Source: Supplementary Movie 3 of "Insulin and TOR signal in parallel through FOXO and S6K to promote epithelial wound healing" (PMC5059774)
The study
The authors use a pulsed ultraviolet laser to destroy one or a few cells in the epidermis of living, anaesthetised early third-instar Drosophila larvae, film the wounds on a spinning disk confocal microscope, and test what insulin and TOR signalling do in healing.

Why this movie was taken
It belongs to the basic description of single-cell wounds, before any signalling gene is altered. The calcium sensor GCaMP3 is expressed throughout the epidermis (e22c-Gal4, UAS-GCaMP3); it is shown in green and is brighter when calcium rises. There is one panel and one channel, with no separate membrane or nuclear marker. Each frame is a merge of 57 confocal planes spaced 0.28 µm apart. The printed clock runs from 0 to 310 s; about 28 distinct frames suggest roughly 11.5 s between images. Whether 0 s is exactly the moment of wounding is not stated. Scale bar 29 µm.

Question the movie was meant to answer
Does the calcium signal in the epidermis change after a laser wound, and if so, when and where?

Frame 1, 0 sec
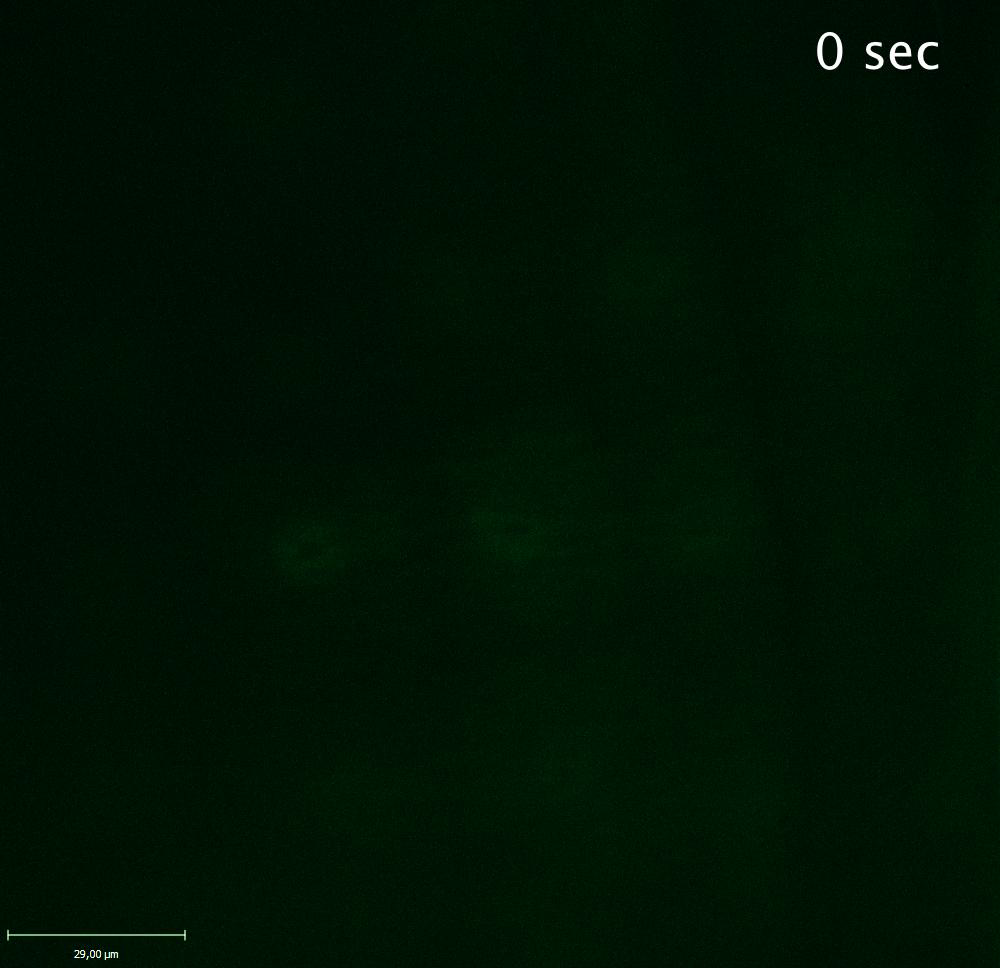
The larval epidermis is a single layer of large, flat polygonal cells that no longer divide. It secretes the cuticle on its outer face and rests on a basal lamina bathed in haemolymph. Septate junctions seal its cells together, and gap junctions can pass small molecules between them. Each cell normally keeps cytosolic calcium near 100 nM, against millimolar levels outside, by pumping it out or into the ER. A laser hit that ruptures a cell abolishes that barrier. In other epithelia, calcium then rises in the neighbours through membrane tears, damage-released ligands that trigger ER release, or gap junctions. The experiment asks whether this happens here, and how far and how long the rise extends.

For now the epidermis looks close to rest: GCaMP3 is barely detectable without brightening, and no cell or ring of cells stands out strongly. Faint patches a few tens of micrometres apart probably mark individual cells, where sensor is concentrated or the cell is thicker around its nucleus. Two have darker centres, which could be nuclei excluding the sensor or nucleoli within them. Their slightly stronger signal could mean more sensor or modestly higher calcium. Nothing identifies a wound yet, so this frame may precede the laser hit or follow it too closely for a response.

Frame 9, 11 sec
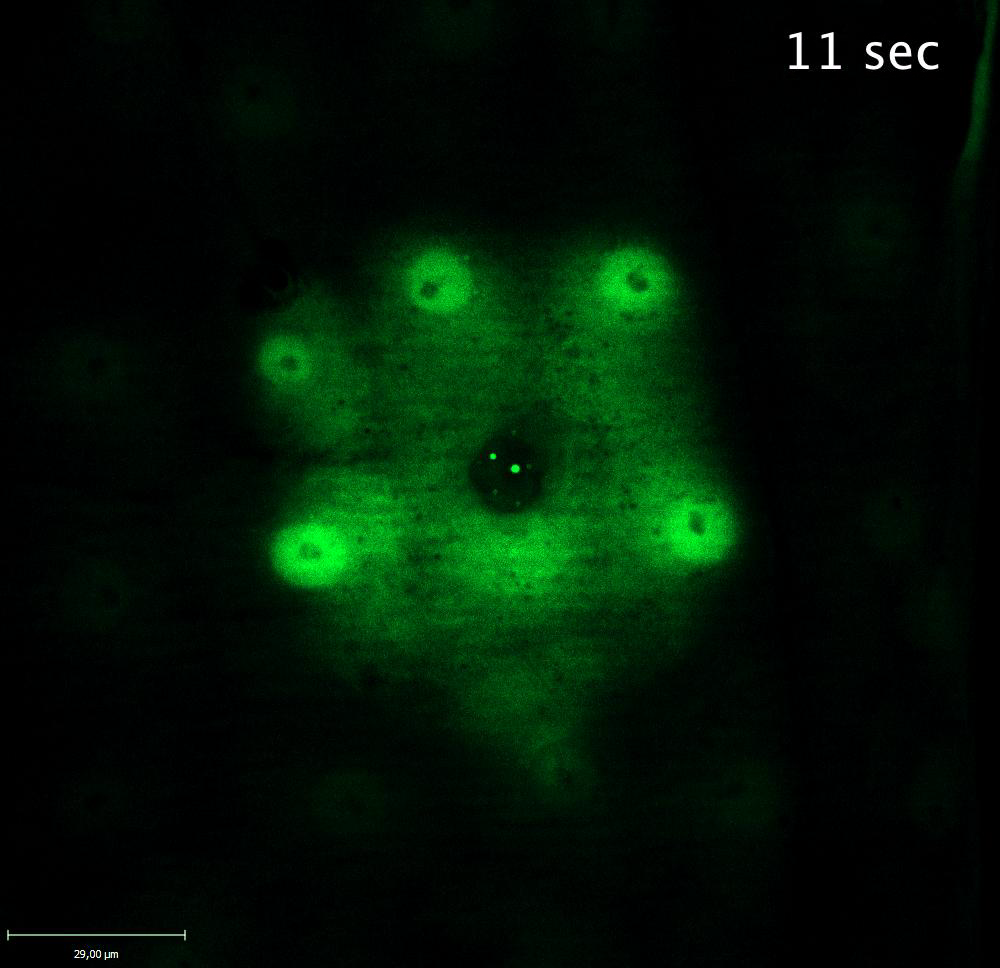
The epidermis has been wounded, and calcium is caught partway through crossing the first ring of neighbours. Strong GCaMP3 signal fills the destroyed cell and the side of each neighbour that faces it, passes over the nuclei of five of them, then drops sharply about 40–45 µm from a dark central disc. The far parts of these cells are still dark, so the rise is travelling outward through each cell rather than switching on everywhere at once. In a sixth neighbour the front has only just reached the nucleus, about 50 µm away. Ordinary cells beyond stay near rest. In embryonic epidermis, too, the wound wave crosses one cell before the next releases calcium (PMC3629559).

The disc, about 12 µm wide, probably marks the laser lesion or a gas bubble rather than the destroyed cell's nucleus, which lay about 9 µm to one side at 0 s. Similar specks appear at laser hits in this study's movies with other reporters, so they are probably burn marks or debris, not aggregated sensor.

Calcium could have entered through membrane tears, or been released from the ER by a damage signal or by IP3 passing through gap junctions. One thin strip about 100 µm away, at a fold, is already bright although the front is far from it, so that strip's signal was probably not relayed from this wound.

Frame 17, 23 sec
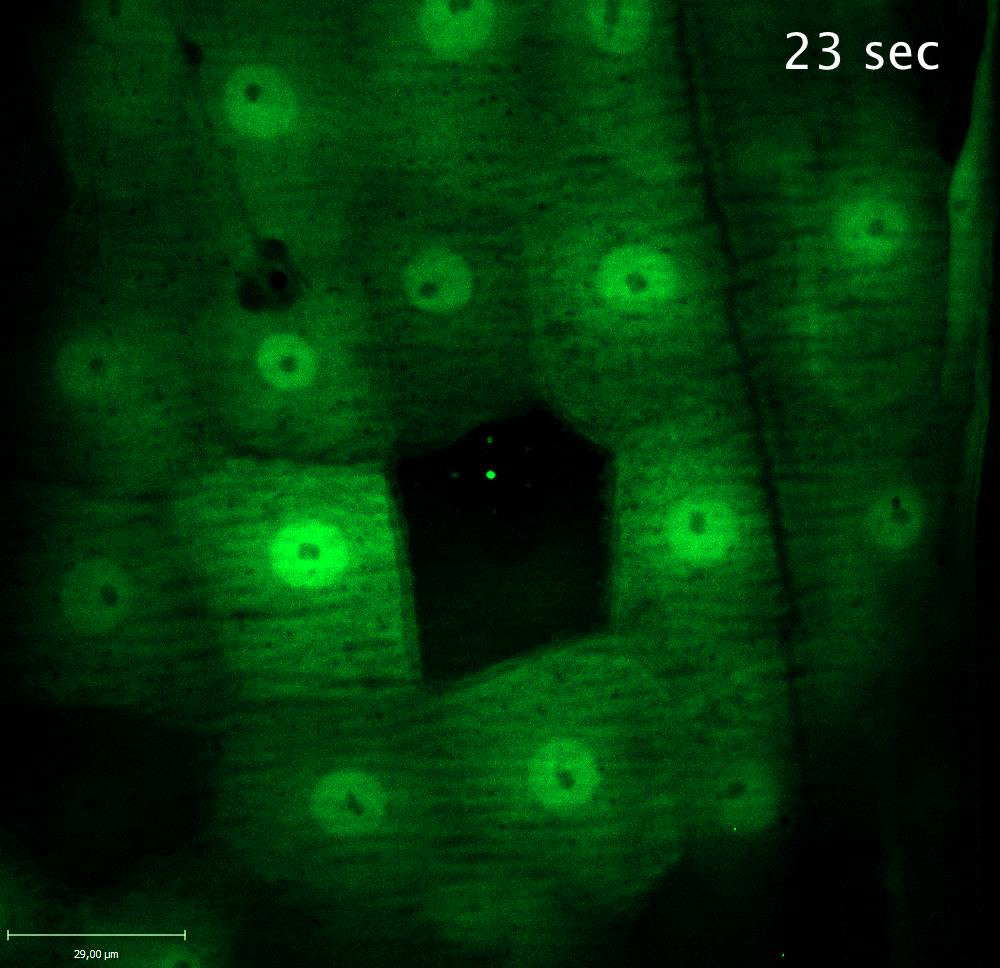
The calcium rise has spread well beyond the wound's direct neighbours. GCaMP3 is now bright in second-ring cells whose nuclei lie up to about 75 µm from the wound centre, so the front advanced roughly 35 µm in 12 s, about 3 µm/s. Meanwhile one direct neighbour has already lost about a third of its nuclear signal and half of its cytoplasmic signal, while most of the first ring stays bright. Because the outer cells do not touch the wound and responded later, membrane tears alone cannot easily explain their rise. IP3 or calcium passing through gap junctions, or a diffusing damage ligand, remain possible. The spread is uneven: one cell about two diameters away stays dark while a patch beyond it, about 105 µm out, responds, suggesting differences in coupling or sensitivity.

The destroyed cell has lost nearly all its signal, first around the laser lesion and with a faint haze left in its far half. Sensor probably leaked out through the ruptured membrane, leaving a dark polygon about 33 by 44 µm. Much of the earlier glow around the disc was therefore its own cytoplasm, and the sixth cell is confirmed as a direct neighbour. The gap's mostly straight sides suggest the neighbours have barely moved, so calcium signalling precedes visible closure.

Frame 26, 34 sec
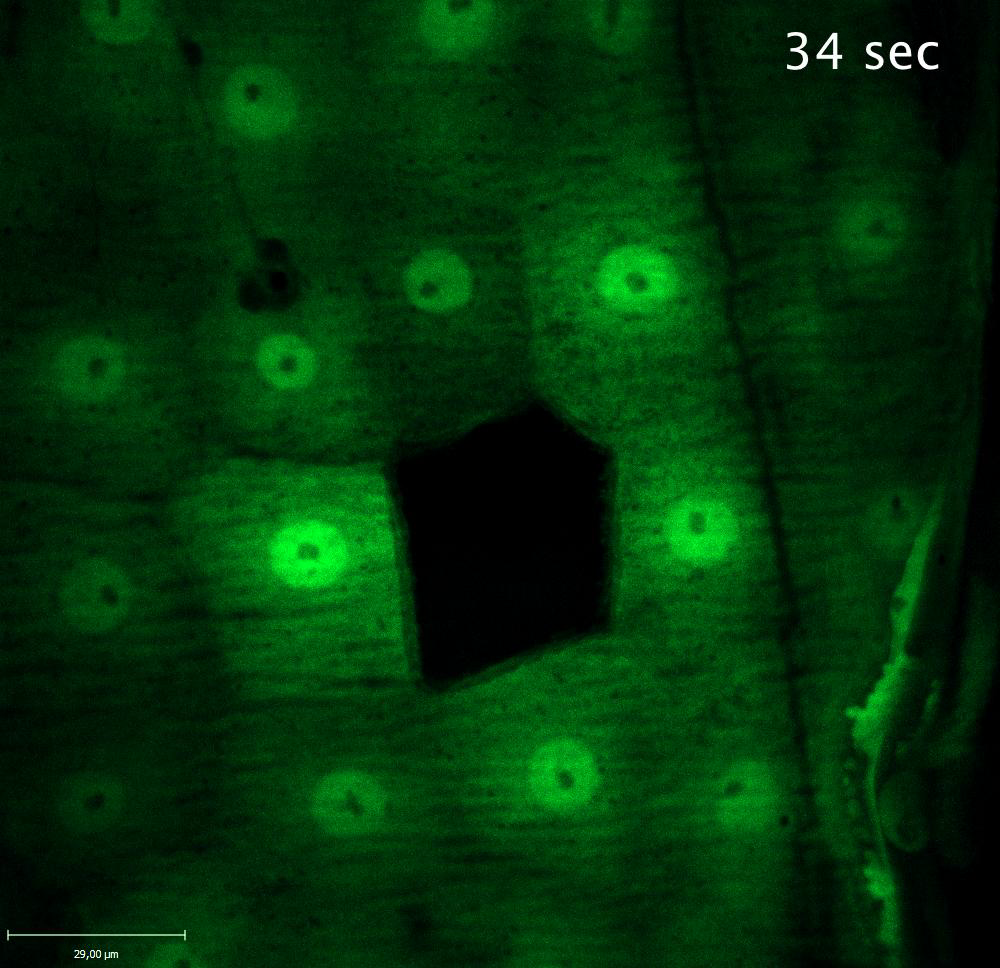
The calcium response is breaking up cell by cell rather than decaying evenly from the wound. Two flanking neighbours stay strongly lit, and another has regained cytoplasmic signal after an earlier dip, yet one cell touching the same gap stays dim. Farther out, several cells on one side that had lit by 23 s have already lost about 20–40% of their GCaMP3 signal, whereas outer cells on the opposite side mostly hold theirs. Meanwhile the signal still reaches new cells: the cell that had stayed dark now responds weakly, so it was delayed rather than unresponsive, and a nucleus about 100 µm from the wound brightens.

Each cell therefore probably sets its own balance between relayed release and pumping, with distance from the wound only part of the explanation. Elongated, toothed cells about 70–90 µm away, near a possible segment border, have lit up along some 70 µm within this one interval. They could be tendon cells, which anchor muscle to the epidermis, but nothing here marks their identity. The stretch of fold that fades farther along does so together with the ordinary cell beside it, so passage between the two stretches is not shown.

The destroyed cell's specks and almost all its haze have gone, consistent with its contents washing out, but the gap's outline is unchanged, so closure is not yet visible.

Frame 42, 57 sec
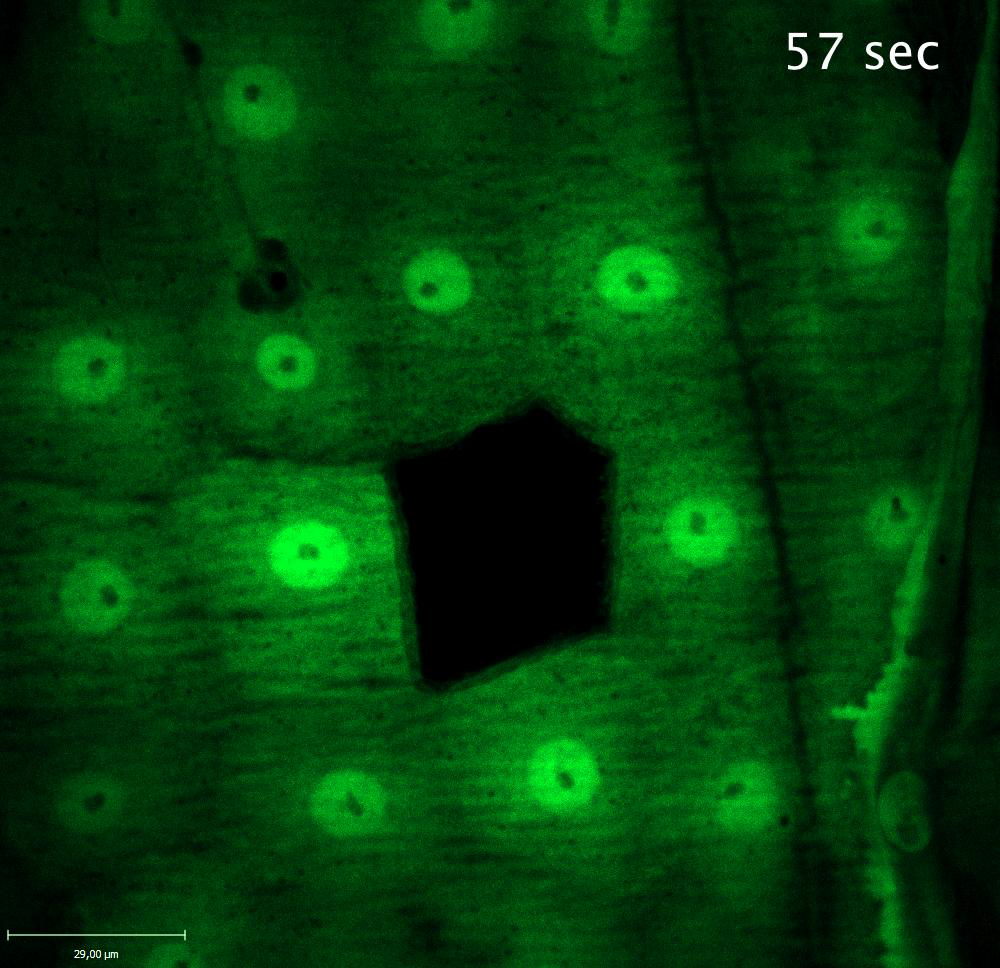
The calcium response rebounds across the epidermis instead of staying confined to the wound edge. Nearly every outer cell now carries more GCaMP3 signal than at 34 s. Two had fallen almost back to their resting level at 46 s before surging again, one on the far side of the segment fold and the other the cell that had responded late. These changes stop at cell borders while neighbouring cells stay bright, so they are probably genuine repeat releases rather than a focus shift. In embryonic epidermis about 40% of cells in the responding zone oscillate after a wound (PMC3629559).

Beside the wound, one flanking neighbour stays strongly lit. The neighbour that was dim at 34 s has nearly doubled its cytoplasmic signal, almost erasing the contrast with the brighter cell beside it, which did not dim. That favours renewed release or entry in the dim cell over simple sharing of calcium across their border, though IP3 arriving through gap junctions could have triggered it.

The toothed cells near the possible segment border stay lit without lengthening much, while the stretch of fold beyond them recovers together with the ordinary cell next to it. The gap's outline remains unchanged, so signalling still precedes visible closure.

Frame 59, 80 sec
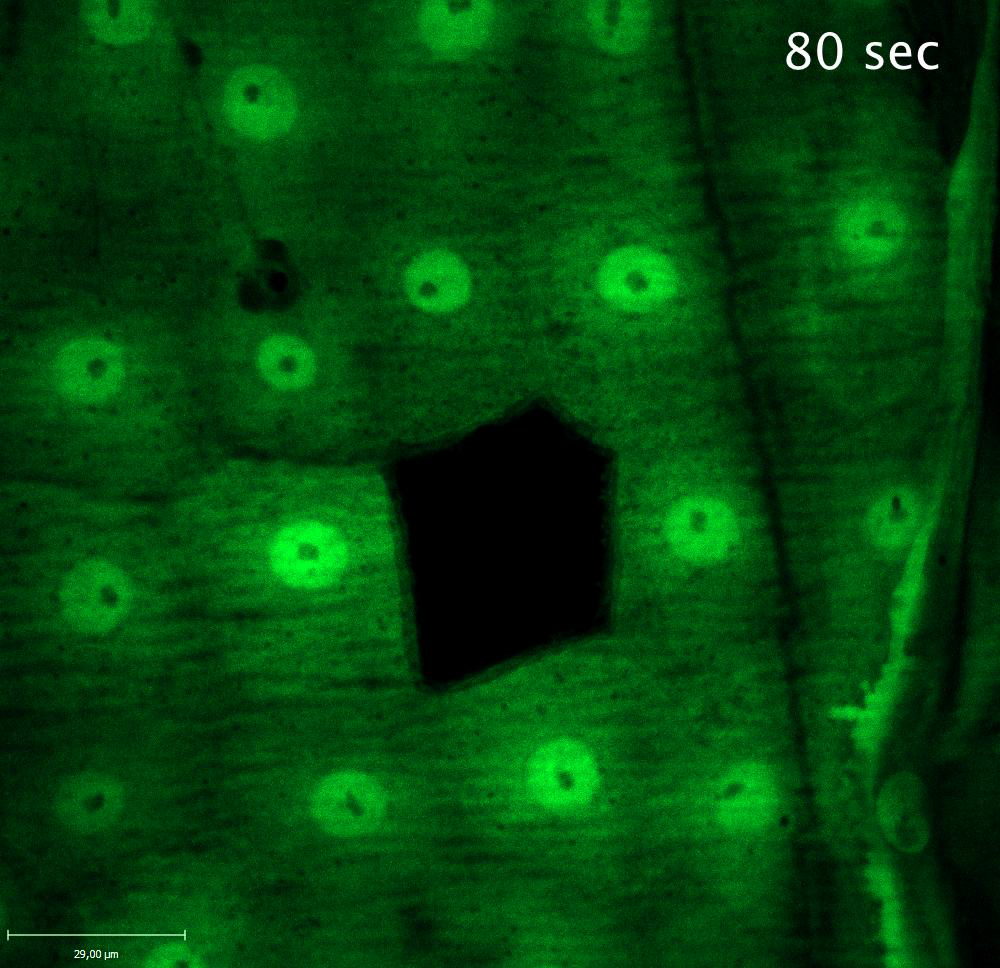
The epidermis has moved from a fast-spreading calcium wave to slow redistribution and recovery. The brightest flanking neighbour is beginning to lose calcium, its nucleus dimming by about 7% and its cytoplasm by about 10%, whereas several outer cells gain GCaMP3 signal by 15–40%, including those farthest from the wound on opposite sides. These opposing trends are hard to explain by bleaching or one uniform focus shift, though local focus may add to the peripheral gain.

Wound-edge cells are probably pumping calcium out or into the ER faster than it enters, while distant cells still receive a relayed signal or release their own stores. Diffusion through gap junctions could also flatten the gradient, but the bright neighbour keeps a sharp step against the dimmer cell beside it. Exchange across that border must therefore be too slow to equalise them, or each cell is regulating its calcium independently.

The gap keeps its outline, so 80 s of signalling has produced no visible closure.

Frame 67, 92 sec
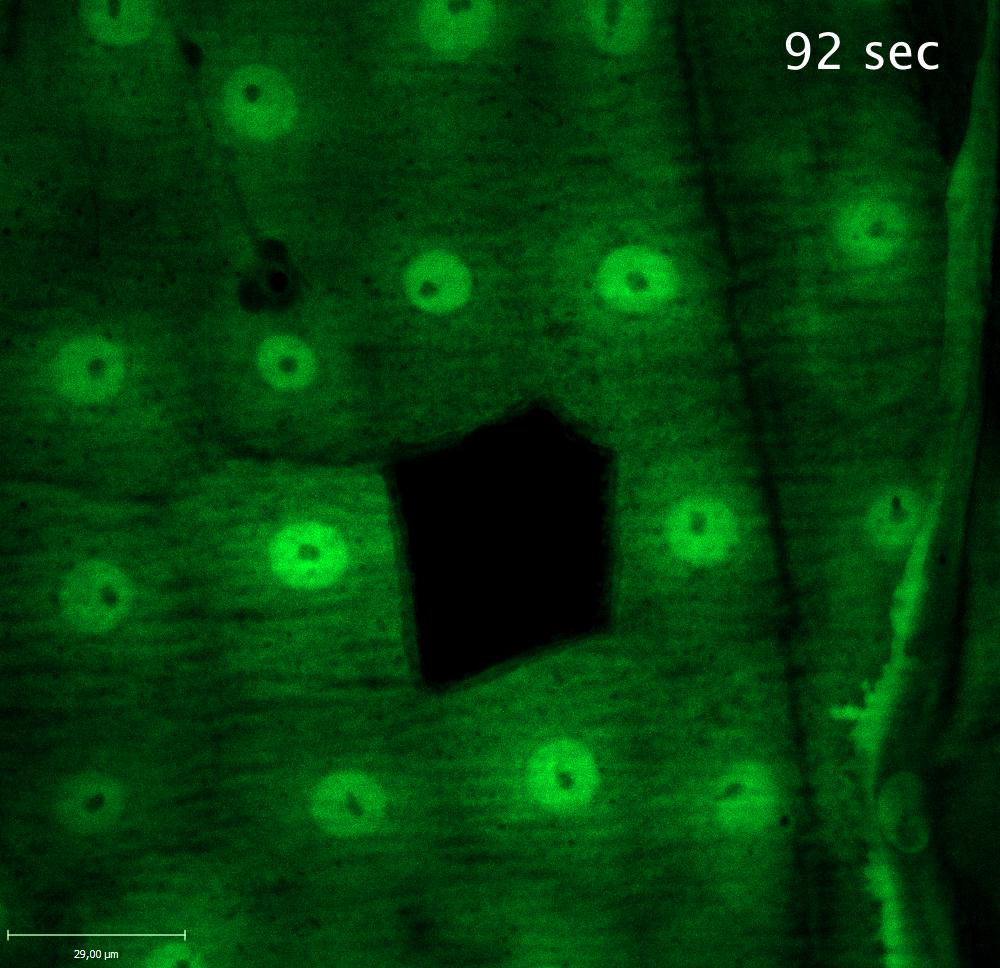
The epidermis has settled into a shared decline: no new cell lights up in these 12 s, and the outward spread has paused or ended. Nearly every cell, beside the wound and far from it, loses about 10% of its GCaMP3 signal, and the gain in outer cells seen up to 80 s has reversed. The brightest flanking neighbour falls by the same fraction as the rest.

Pumping into the ER and out of the cell could now exceed release and entry across the whole sheet, even in cells that lit up at different times. However, so uniform a fall, without any cell borders in it, could also come from a small change in focus or illumination. Nuclei remain brighter than cytoplasm in nearly every cell, probably because these flat cells are thickest there or hold more sensor in the nucleus, so this contrast need not mean higher nuclear calcium.

The flanking neighbour's sharp step against the dimmer cell persists, so the shared fall has not evened out the two cells. The gap's outline is unchanged, with no visible closure.

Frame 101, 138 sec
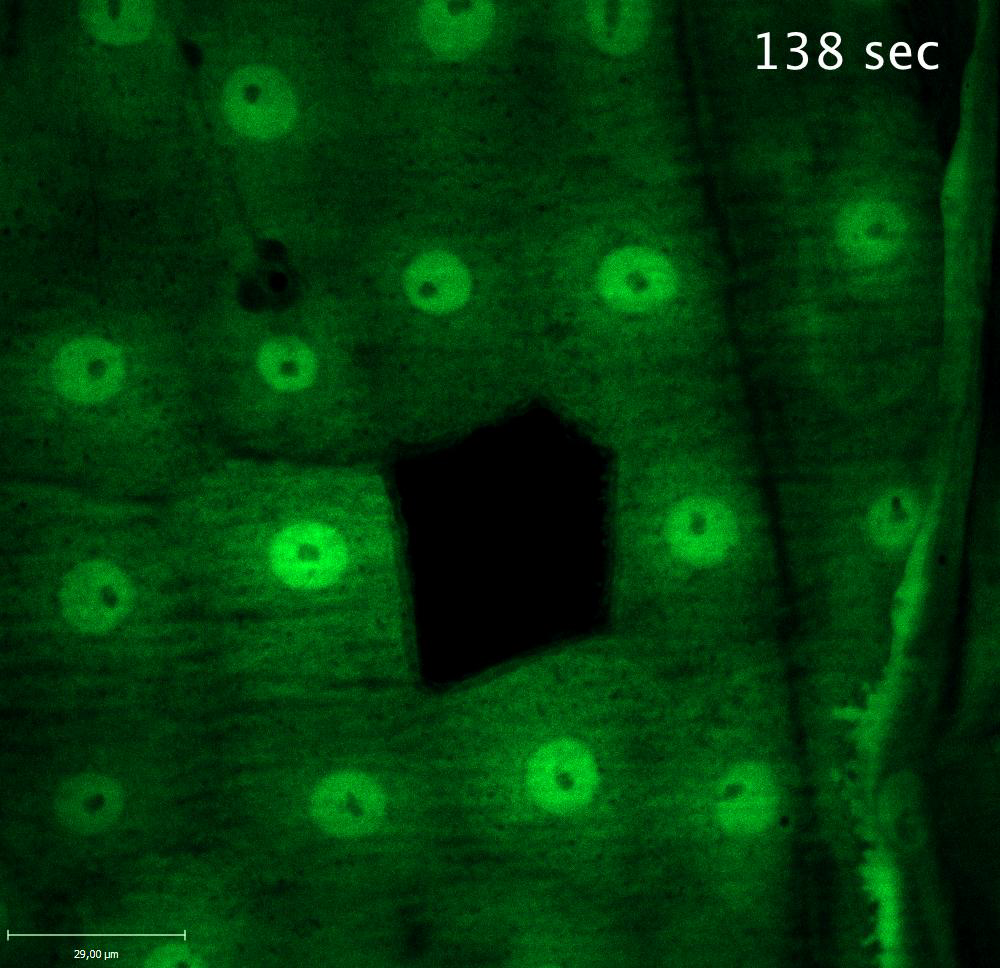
The epidermis reaches the bottom of its shared calcium decline and begins to level off, with no second wave over these 46 s. Most nuclei lose roughly another 7% of their GCaMP3 signal by about 115 s, then regain about 4% by 138 s. The brightest flanking neighbour ends where it began, so its earlier decline has stopped. Entry or store release probably again matches pumping. Because the signal turns upward under continued imaging, bleaching cannot be the main cause of the earlier fall. The diffuse signal around the nuclei on one side of the wound ends slightly weaker relative to the nuclei, which fits slow cytoplasmic clearance or a small change in focus.

The elongated structure near the possible segment border stays bright. Its farther stretch gains about a third in a single interval near 126 s and shows more small, tooth-like projections, while the oval, nucleus-like body beside it becomes less distinct. The folded tissue changes its appearance there at the same moment, so movement or refocusing is more likely than continued calcium spread.

The gap keeps its straight-sided outline: over two minutes of elevated calcium have brought no visible closure.

